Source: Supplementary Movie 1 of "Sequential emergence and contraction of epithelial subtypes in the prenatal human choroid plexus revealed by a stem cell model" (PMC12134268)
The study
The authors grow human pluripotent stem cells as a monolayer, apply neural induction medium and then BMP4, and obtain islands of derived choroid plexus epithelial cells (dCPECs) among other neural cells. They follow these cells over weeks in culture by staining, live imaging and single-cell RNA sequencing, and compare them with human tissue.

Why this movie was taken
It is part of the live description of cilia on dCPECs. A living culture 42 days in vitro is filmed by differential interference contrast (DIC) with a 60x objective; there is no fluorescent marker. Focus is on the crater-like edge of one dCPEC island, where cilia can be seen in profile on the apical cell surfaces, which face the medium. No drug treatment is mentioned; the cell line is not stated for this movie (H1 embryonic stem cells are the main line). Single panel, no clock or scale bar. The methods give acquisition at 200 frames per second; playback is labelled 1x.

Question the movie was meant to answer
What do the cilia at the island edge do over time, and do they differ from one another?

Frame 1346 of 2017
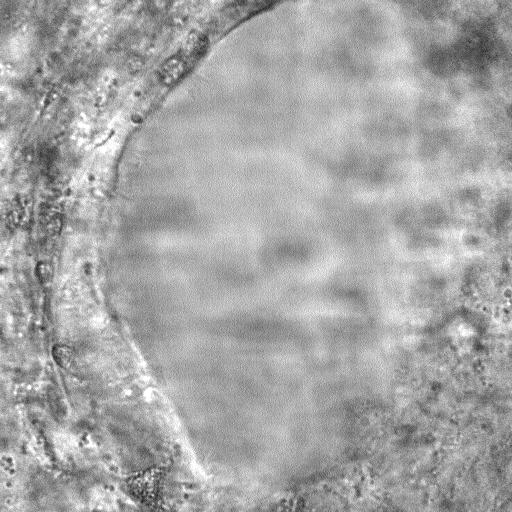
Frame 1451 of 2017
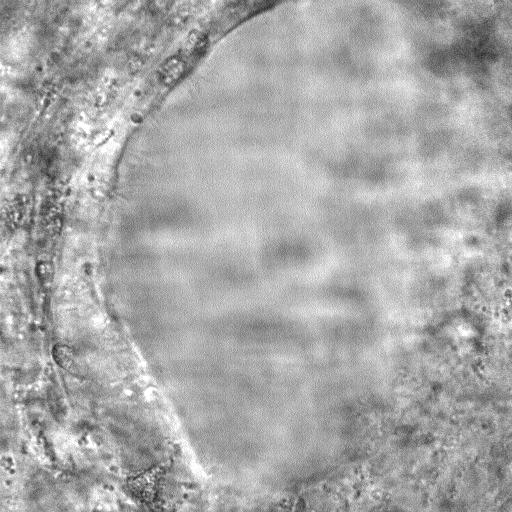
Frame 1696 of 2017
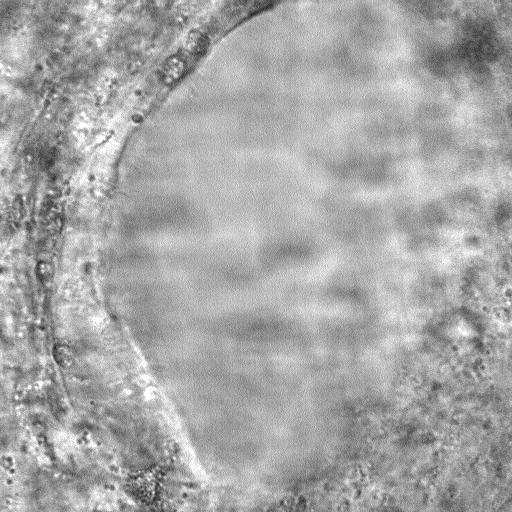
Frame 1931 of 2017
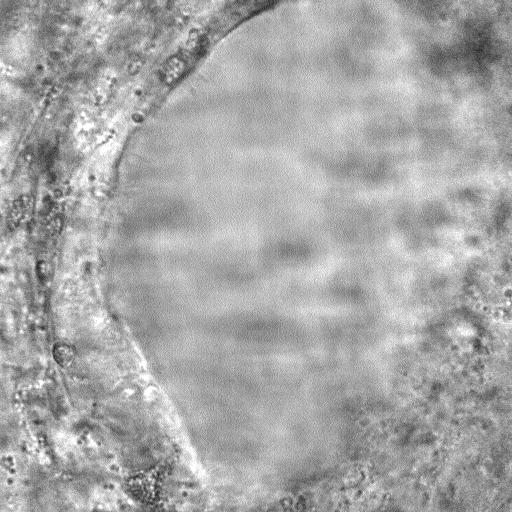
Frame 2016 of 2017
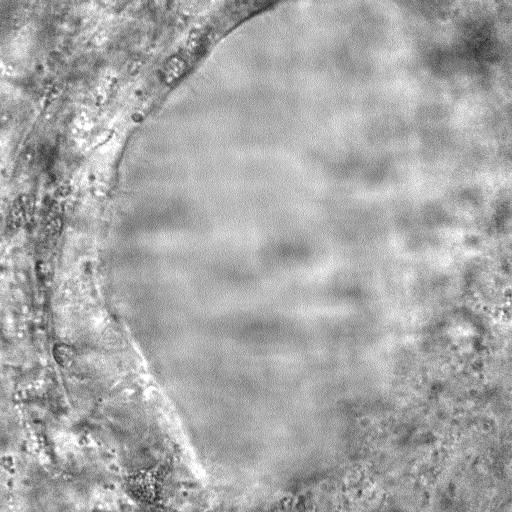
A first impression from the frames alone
The slow tuft leaves one long-held pose for a fainter, more curved pose and does not return. From the start the shafts fan outward from one patch, and one distinct shaft later dominates. Between about frames 1490 and 1610 contrast falls by about a fifth (earlier measurement). The remaining shafts then look thin and arched (frames 1613 to 1785) and stay faint to the end. A slow cilium that holds one posture for seconds and then another differs from both a steady beat and continuous thermal wobble. Possible causes are brief motor activity in a mostly quiescent axoneme, a switch between stable bends, contact with a neighbour, or rotation out of the focal plane. The shafts beside the vesicle-rich cell become slightly clearer over the same period, which weakens a simple whole-field focus loss. However, defocused shadows across the hollow also change at about this time, so axial creep remains a serious alternative.

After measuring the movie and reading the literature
One slow cilium swings upward, base first
In one recording of lab-grown human choroid plexus cells, a single slow cilium-like shaft creeps upward throughout and then, near frames 1490 to 1600, tilts about ten degrees more with its base leading its tip; a small disturbance elsewhere in the picture happens at the same time, so one focal plane cannot prove that the cilium itself moved.

What cannot be tested comes first: this is one shaft in one focal plane, with one event, no matched repeat in two other movies, and no drug or marker. The cause is open.

The slow tuft sits midway along the apical wall. After registration, one dark shaft can be followed through the whole movie. It does not hold one pose and then jump. It creeps from about 22 degrees below horizontal to about 14 over the first 1490 frames, tilts upward by about 11 degrees between 1490 and 1610, and creeps on to about 1 degree. The first reader was right about the time, the place and the lack of return, and wrong about a long-held pose and a lasting extra curve. Its line contrast does fall, but to values like those early on.

The tilt survives a measurement that assumes no base and uses no registration, while the wall beside it moved 0.2 pixels or less. Of 441 tiles, the tuft's changed fastest, relative to its own usual rate, in this interval. The proximal shaft moves first: midpoints run from about frame 1490 near the base to 1560 distally. A simulated simultaneous fade from an old shaft to a new one gives a spread of only about 20 frames.

Several results count against a true swing. Distally, a fade between two shafts fits as well or better, and line width does not tell them apart. The shaft also weakens during the tilt, as a fade would predict. More patches of the picture than usual peak at this time, 20 to 23 clusters against a median near 12, and a floor patch peaks at the same frame as the tuft. The field-wide rise is only about 10%, but a slight tilt or axial shift of the culture could carry the section through a splayed fan, and could mimic a base-first sequence. Shafts in Movie 3 fade in one plane without a clear swing. I therefore give a true tilt about 0.55 and a section effect about 0.35.

The paper describes variable beating and pools tip positions without time order, so it neither reports nor excludes this. Its timing statements disagree, so the tilt lasted about half a second or several seconds. Weak, randomly oriented motion is known for mouse choroid plexus cilia, and base motion is known to move primary cilia. This is a modest, single case. Fast z-stacks would settle whether the shaft moved.

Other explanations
1. Local or regional tilt/axial shift carrying the section through a splayed fan, or one shaft replacing another (about 0.35, raised on re-check). For: more tiles and clusters than usual change at 1460-1590, and the floor patch peaks at the same frame; steady tissue decorrelation all movie; several shafts visible early; crossfade not excluded distally; a tilted section could itself give a base-to-tip delay, which my simultaneous simulation does not test; Movie 3 fading. Against: wall beside, above and below the tuft stays at 0.99-1.17x with little correlation to the tuft rate (r 0.11-0.30).
2. Strong whole-field focus jump (about 0.03). For: field median rate up 10%; upper-wall sharpness falls 13.05 -> 12.64 after the step. Against: 10% is small beside 2.5-2.7x, and other regions change by up to about 5%, some upward.
3. Lateral drift (about 0.02): about 1 px in all and smooth; step survives registration.
4. Thermal wobble alone (about 0.03): pre-step scatter 0.5-0.8 deg against an 11 deg one-way step.
5. Splice, repeats or display scaling (about 0.01): frame differences uniform, mean intensity change <2%.
A switch between two stable bends is a form of the main reading and is not supported: drift before and after, no repeated plateau.

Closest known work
Nearest opened: PMC4325912 (review). Same: mouse choroid plexus cilia show transient perinatal motility with low frequency, small amplitude and random orientation. Differs: beating, not one slow lasting tilt. What is left as new: one base-first tilt in one human shaft, unproven in space.
PMC12134268 (source, opened): same cells and movie; variable motility, no time course.
PMC7105448 (opened): primary cilium tips fluctuate partly from actomyosin-driven basal body motion, citing Battle 2015 (not read). Differs: solitary primary cilia in an optical trap.
PMC4714969 (opened): ependymal cilia and calcium; no slow tilt in the passages returned.
PMC6249098 (search result only): switching dyneins off bends cilia.
PMC3507226 (Narita 2012) could not be read; Nonami 2013 not read; either may describe similar slow motion.

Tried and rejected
Large focus step; lateral drift; splice or repeats; two-state reading; lasting extra curvature. Withdrawn from my first version: that only the tuft changes faster at this time; the hand-picked regions in a check missed a coincident rise elsewhere. Also withdrawn: probabilities for separate drivers. Movie 2 tile ratio as a repeat count: no specificity. Structure-tensor angle: noisy, shifts from about -64 to about -75 deg after 1600. Movie 3 as a clean focus control: shafts change more than the wall there too.

